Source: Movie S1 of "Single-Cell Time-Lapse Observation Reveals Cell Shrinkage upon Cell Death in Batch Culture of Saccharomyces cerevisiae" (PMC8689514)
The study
The authors follow single budding yeast cells from stationary-phase batch cultures under the microscope, measuring cell area and dye staining over time, to ask whether a cell's size is related to its chance of dying during chronological ageing. Most of the imaging uses cells grown in a defined medium (SDC).

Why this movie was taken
It tests a different culture condition, a complex medium. W303 strain cells were grown in YPD (yeast extract, peptone, glucose) for 15 days, then placed on an agarose pad containing conditioned YPD medium and propidium iodide (PI) and kept at 30 °C. Single panel: phase contrast (grey) merged with mCherry-channel fluorescence (red). Red is PI, used in this study to mark cells that have lost membrane integrity, its definition of death. One image per hour; the printed clock runs from 0 to 75 hr. Scale bar 5 µm.

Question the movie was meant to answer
How do individual cells from an old complex-medium culture behave over time, in number, size, shape, surroundings and PI staining?

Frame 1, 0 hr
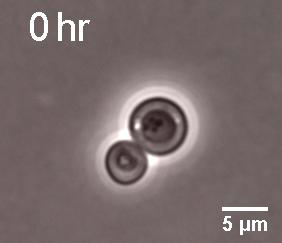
The movie follows two budding yeast cells that have outlived their food supply. In YPD, yeast first ferment glucose, then respire the ethanol they made; when carbon runs out they stop dividing, living on stores such as glycogen, trehalose and lipid. Stationary cultures are mixed: some cells become quiescent, others stop without gaining the same stress resistance (PMC5349021). Survival in this non-dividing state is chronological ageing. It depends on an intact plasma membrane, whose ATP-driven pumps maintain ion gradients, and on a wall that holds the cell's shape against turgor. Conditioned medium should keep the cells starved, so the experiment asks whether they stay static, change size, resume budding or die. PI cannot cross an intact membrane; once inside a leaky cell it binds nucleic acids and fluoresces.

After 15 days in culture, both cells still exclude PI, so by this study's definition both are alive. They are round, smooth-edged and phase-dense with bright halos, as expected of turgid cells with concentrated contents. The larger is about 6 µm across, the smaller about 4.5 µm; they touch and may be mother and daughter, but no bud neck is clear. The large cell's round central compartment, holding dark granules, is probably its vacuole, and the refractile spots beside it may be lipid droplets. Neither cell has an obvious small bud, consistent with arrest, though one frame cannot prove it.

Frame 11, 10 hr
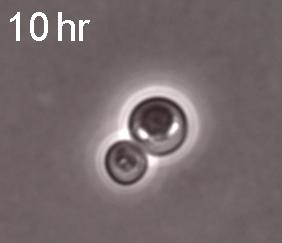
Both cells stay arrested and alive, but the larger one reorganises inside. Well-fed yeast would divide several times in 10 hours; neither cell buds or measurably changes diameter, so the conditioned medium has not visibly restarted growth. Both still exclude PI, so their membranes remain intact by the study's measure.

In the larger cell, the granules in the presumed vacuole keep changing position over the first 5 hours, suggesting a fluid lumen in which they drift; they could be polyphosphate-rich or undigested autophagic material. From about 7 hours, larger refractile patches persist against the vacuole. By 10 hours two flank it, and the vacuole sits off-centre, away from the neighbour, with its granules less distinct. Lipid droplets may be clustering there, perhaps for use as fuel by lipophagy, known in stationary-phase yeast, but a shift in vacuole depth or focus could also brighten its edge. The smaller cell's contents rearrange without a clear trend.

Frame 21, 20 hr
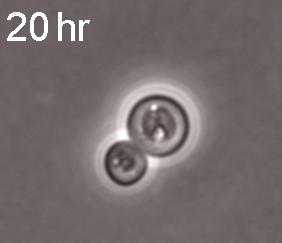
The larger cell has begun to enlarge slightly while staying alive and unbudded. Its diameter holds until about 15 hours, then creeps up by roughly 5% by 20 hours, about a tenth more area. Two explanations are open: renewed biosynthetic growth toward the size at which yeast commit to budding, or water uptake as ion pumping or osmolyte control weakens. The paler look of its vacuole and cytoplasm does not decide between them, because the paling began in the first 10 hours, before any enlargement, and the neighbour pales a little too, so focus probably contributes. A focus change is less likely to explain the size, since the touching smaller cell keeps its diameter. Both cells still exclude PI, so the enlargement happens behind an intact membrane.

Inside the larger cell, the two refractile patches give way to several small bodies around the vacuole by 12–15 hours, then to fewer, larger ones. The vacuole returns toward the cell centre, and by 20 hours one bright body overlaps or indents it. Discrete mobile bodies favour lipid droplets over a vacuole-edge effect; whether the vacuole is engulfing one by lipophagy cannot be told here.

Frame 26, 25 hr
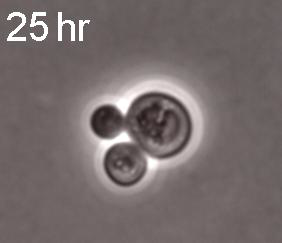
The larger cell has left its arrest and is budding, so conditioned YPD did not hold it. It enlarges fastest from 20 to 23 hours, from about 6.3 to roughly 6.8 µm, then stops enlarging as growth passes to the bud. A faint bulge appears on its surface near the neighbour at 23 hours, becomes a dark, necked bud about 2.6 µm across by 24 hours, and reaches about 3.4 µm by 25. Its growth from the mother's surface rules out a cell drifting in.

Enlargement followed by budding is best read as growth toward Start, the size- and nutrient-sensitive commitment to division. Once past Start, polarised actin normally carries secretory vesicles of membrane and wall material into the bud, which explains why the mother's own size now levels off.

The mother's interior darkens sharply after 20 hours and her bright bodies become less conspicuous, although focus contributes. Fuel for this growth could come from her stores or from residual medium nutrients, perhaps with better oxygen supply. The smaller cell stays unbudded at constant size, so the response is individual. All cells exclude PI.

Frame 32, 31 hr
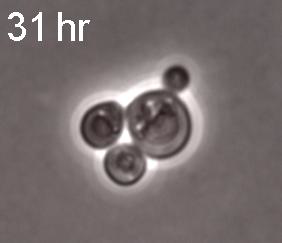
The larger cell has begun a second division cycle, so its return to growth is sustained. Its first bud expands fastest at the start, gaining about 0.7 µm in diameter between 25 and 26 hours, then only about 0.1 µm per hour, to roughly 4.6 µm by 31. A second bud appears faintly on another part of the mother at 29 hours and reaches about 2.7 µm by 31. A new bud normally means the previous nuclear division is complete, although neither mitosis nor separation is visible here. About 6 hours separate the two bud emergences, against roughly 1.5 hours in fresh YPD, suggesting limited nutrients. The mother barely enlarges, so most growth goes into the buds.

The first daughter now has a distinct round compartment, probably a vacuole, and small refractile bodies, but no bud; newborn daughters usually must grow before Start. Bright bodies are conspicuous again in the mother from 29 hours, so budding has not visibly exhausted whatever store they represent. From 31 hours they lie beside a dark, irregular band along one margin of her large vacuole. The small original cell remains unbudded and constant in size. All cells exclude PI.

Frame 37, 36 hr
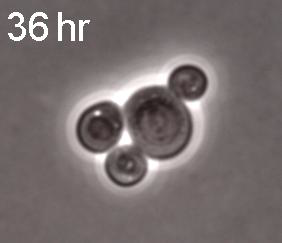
The growth stays sustained: the second bud matures while the first daughter enlarges without budding. The second bud expands fastest from 31 to 32 hours, from about 2.7 to 3.5 µm, then slowly to about 4 µm. This slowing fits the switch, known in yeast, from bud growth towards mitosis and cytokinesis, though neither is visible. The first daughter reaches roughly 5 µm, as expected of a newborn still growing toward Start.

From 34 hours the mother loses her round outline and bulges on the side between her two offspring. That side moves out by about 0.3 µm in two hours, while her opposite side does not move until about 36 hours. In the same hour that the bulge appears, between 33 and 34 hours, the second bud abruptly shifts about 1 µm, as if pushed or freed at its neck. The bulge may be her own wall yielding locally, or a third bud hidden above or below focus. About 5 hours after the last emergence a bud is plausible, but no neck shows. Her refractile bodies fade, while the dark band along her vacuole margin, already present before the bulge, persists beneath it.

The small original cell stays unbudded and constant in size. All cells exclude PI.

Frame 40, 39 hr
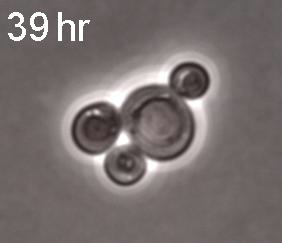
The mother is now swelling as a whole, not only at her bulge, so water uptake is probably outpacing what her wall can hold. From 36 to 39 hours her outline widens by roughly 7%. The side away from her offspring, steady for the previous 10 hours, moves out by about 0.2–0.3 µm, almost as far as the bulge does. Her interior turns markedly paler over the same hours and her vacuole loses its distinct granules, while the small neighbour's brightness stays constant, so this looks like real dilution, not a focus change. The crescent between her two offspring pushes out until it meets the first daughter.

A dark arc sharpens between this crescent and her interior from 37 to 39 hours. It follows the band seen along her vacuole since 31 hours, so it is more likely the vacuole's margin, with displaced cytoplasm outside it, than the edge of a hidden third bud. A bud overlapping her in depth is not excluded, but no neck is visible.

The first daughter grows slowly to about 5.2 µm and shifts slightly outward, perhaps nudged by the swelling. She remains unbudded, presumably still in G1. The second bud has nearly stopped growing at about 4 µm, but now shows a clearer round compartment, probably a vacuole, and refractile bodies. The small original cell is unchanged, and all cells exclude PI.

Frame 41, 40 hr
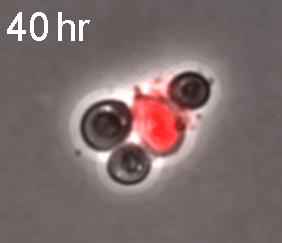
The mother has burst: within one hour she becomes strongly PI-positive and collapses from an outline of about 8 µm to a body of roughly 5 by 6 µm. PI-stained material and dark fragments lie outside her, so cytoplasm and nucleic acids have probably spilled through a torn wall, and loss of turgor explains the shrinkage. A jagged projection remains where the bulge was, making that region a plausible rupture site. Both offspring move about 1 µm inward as she gives way, so her swollen body had been holding them apart; the small original cell shifts by less than half as much.

The preceding whole-cell swelling and paling fit osmotic failure of a weakening wall, although a bud still sharing her cytoplasm could have been lost with her. The trigger is unknown. W303 strains generally carry a truncated, inactive SSD1 allele, and loss of Ssd1 activates the wall-stress pathway (PMC8552689), so a strain-specific wall weakness is possible.

Both offspring keep their size and exclude PI, so each had probably sealed itself off by cytokinesis. The small original cell, which never divided, also remains alive by the PI measure.

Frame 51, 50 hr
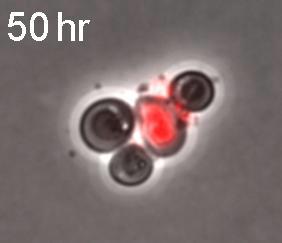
The burst mother is now a corpse losing its contents, while her two offspring survive and keep growing. Her remaining wall holds its outline from 40 to 50 hours, but the PI-stained mass inside fades and draws back, leaving a widening pale rim. Its stained area falls by about a quarter, mostly in the first 5 hours. Nucleic acids and cytoplasm are probably being degraded, leaking out or condensing, though bleaching could add to the fading. The jagged projection separates into a loose fragment by about 45 hours, so it was probably torn debris. PI-stained material persists against the second daughter's edge, but her interior stays dark, suggesting spilled contents stuck outside an intact cell.

The first daughter enlarges gradually from about 5.2 to 5.6 µm, near 0.04 µm per hour and slower than before the rupture, while a refractile body shifts around her vacuole margin. The second daughter gains roughly 8%. Neither buds, consistent with slow G1 growth on dwindling nutrients, although the mother's fate means vacuolar swelling cannot be excluded. The small original cell keeps its size; all three intact cells exclude PI, so the death has not visibly harmed its neighbours.

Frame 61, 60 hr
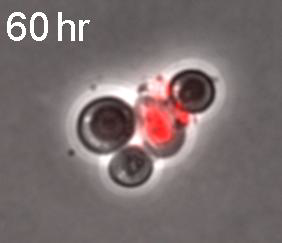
The two offspring keep enlarging without budding, and the first daughter's interior abruptly reorganises. She expands gradually from about 5.6 to 5.9 µm, and the second gains roughly 4–6% in diameter. About 36 hours after emerging the first is still unbudded, but she remains smaller than her mother was at first budding, roughly 6.8 µm, so slow G1 growth below a size threshold still fits. Falling nutrients may also be holding her before Start, or she may be gaining volume by vacuolar swelling.

Until 59 hours her dark central compartment, probably the vacuole, is about 3.4 µm across, with refractile bodies on the side facing the dead mother. By 60 hours it is about 4.2 µm across and lies against that side, while the refractile bodies and a bright cytoplasmic crescent are on the far side. Vacuole fusion or swelling could do this within an hour; so could the cell turning over, which would show the same organelles from another angle.

The dead mother's PI-stained mass becomes patchier and her outline near the second daughter blurs, but the stained amount hardly changes, so breakdown has nearly stopped. Spilled stained material stays against the second daughter's wall. The small original cell keeps its size, its contents still rearranging; all three intact cells exclude PI.

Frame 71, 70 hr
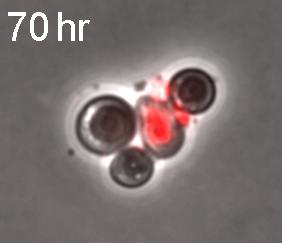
The first daughter keeps enlarging without budding, while her vacuole stays broad but does not visibly widen further. She grows gradually from about 5.9 to 6.1–6.2 µm across, and the second daughter gains another 3–4%, while the small original cell keeps its size and is nudged slightly aside. In the first daughter, the broad dark compartment, probably the vacuole, still lies toward the dead mother and leaves a bright cytoplasmic crescent on the far side. Refractile bodies, possibly lipid droplets, repeatedly brighten, merge in outline and separate there. A dark granule at the vacuole margin also comes and goes, so her contents remain mobile.

A cell that enlarges around a vacuole of steady width is probably adding cytoplasm, which leans toward slow biosynthetic growth before Start. A vacuole enlarging in depth would not show in this view, so vacuolar swelling is not excluded.

The corpse's PI-stained remains again change little. All three intact cells exclude PI.

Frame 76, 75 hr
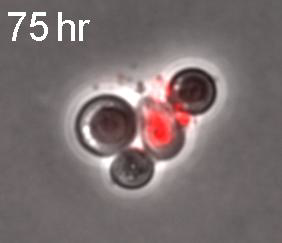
The first daughter ends the movie still enlarging but undivided, about 51 hours after she emerged. She gains another 2–3%, to roughly 6.3 µm, and the second daughter perhaps 1–2%. The first daughter's broad vacuole still leaves a cytoplasmic crescent, where refractile bodies, possibly lipid droplets, keep shifting. A dark granule stands out inside the vacuole at 74 hours and is indistinct again by 75, consistent with drift through a fluid lumen. Slow biosynthesis and vacuolar swelling both remain possible.

The corpse's PI-stained core barely changes, while small, faintly stained particles come and go beside the first daughter, probably drifting debris. Both daughters have gained a very faint signal in the PI channel, about a tenth of the corpse's, while the small original cell has not. It is far below the staining of membrane failure and may be autofluorescence, for example from the vacuolar pigment of adenine-requiring yeast (PMC8407705), if this strain makes it; slight dye entry cannot be excluded.

Over 75 hours, two similarly treated cells took different courses: the larger enlarged, budded twice and burst, whereas the smaller kept its size and survived with both offspring. That fits a link between enlargement and death, but one lineage cannot establish it, and the still-growing daughters' fate is unknown.

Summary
Two yeast cells from a 15-day YPD culture begin unbudded and PI-negative, with intact membranes, arrested but, in one case, still able to resume growth. The larger, about 6 µm across, starts enlarging after about 15 hours, fastest from 20 to 23, shows a bulge at 23 and a clear bud by 24. A second bud appears at about 29 hours. From 34 hours she bulges on one side; from 36 she swells on all free sides and pales. Between 39 and 40 hours she shrinks abruptly, becomes PI-positive and sheds material, as expected when wall and membrane fail under turgor, and both offspring fall inward. The trigger is unknown.

Her remains lose about a quarter of their stained area by 50 hours, mostly early, then change little. Both daughters stay PI-negative, apart from a very faint late signal, and enlarge gradually to 75 hours without budding. The first daughter's interior reorganises abruptly at about 60 hours, leaving a broad compartment, probably the vacuole, against one side. The smaller original cell, about 4.5 µm, never divides and nearly keeps its size. Conditioned medium thus allowed slow, limited growth in one cell and continued arrest in its neighbour.

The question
For these cells, the movie answers clearly. Living cells rise from two to four, counting buds as they mature, then fall to three (0, 25, 39 and 40 hours). Only the larger original cell divides; her outline grows by about 65% in area by 39 hours, loses its roundness, and she bursts and stains with PI. Her offspring gain about 45% in area from 40 to 75 hours and the smaller original cell barely changes; all stay round or nearly so and exclude PI by the study's measure (75 hours). The surroundings gain debris and PI-stained material that persists beside the second daughter without visibly harming her.

For size and mortality in general, it answers only partly: one enlarging cell died, but two enlarging daughters survived to the end, and there is no larger sample here.

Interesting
1. The two original cells respond differently in a shared environment. The larger may have been less deeply arrested or nearer the size needed for Start; stationary cultures are known to mix quiescent and non-quiescent cells that resume budding at different speeds (PMC5349021). The difference is clear, its cause uncertain. Many cells could be tracked with a Whi5 reporter, comparing initial size and stress-reporter level with re-entry.

2. The mother's bulging and paling precede rupture by several hours. Expansion on all free sides together with paling favours osmotic swelling behind a weakened wall over a hidden third bud that failed. W303 strains generally lack active Ssd1, a regulator of wall genes (PMC8552689), which may matter here. I have moderate confidence in wall failure and less in its origin. Z-stacks with vacuole, septin and wall markers would separate these; sorbitol should delay death if turgor drives it, and restoring SSD1 would test the strain effect.

3. The first daughter enlarges for about 51 hours without budding, while remaining phase-dense rather than paling as her mother did. Her vacuole does not visibly widen after 60 hours although she keeps growing, which leans toward slow biosynthesis, but vacuolar expansion in depth remains possible. The enlargement is certain, its mechanism not. Vacuole volume, dry mass by quantitative phase imaging and Whi5 location would test this, with longer imaging to reveal her fate.

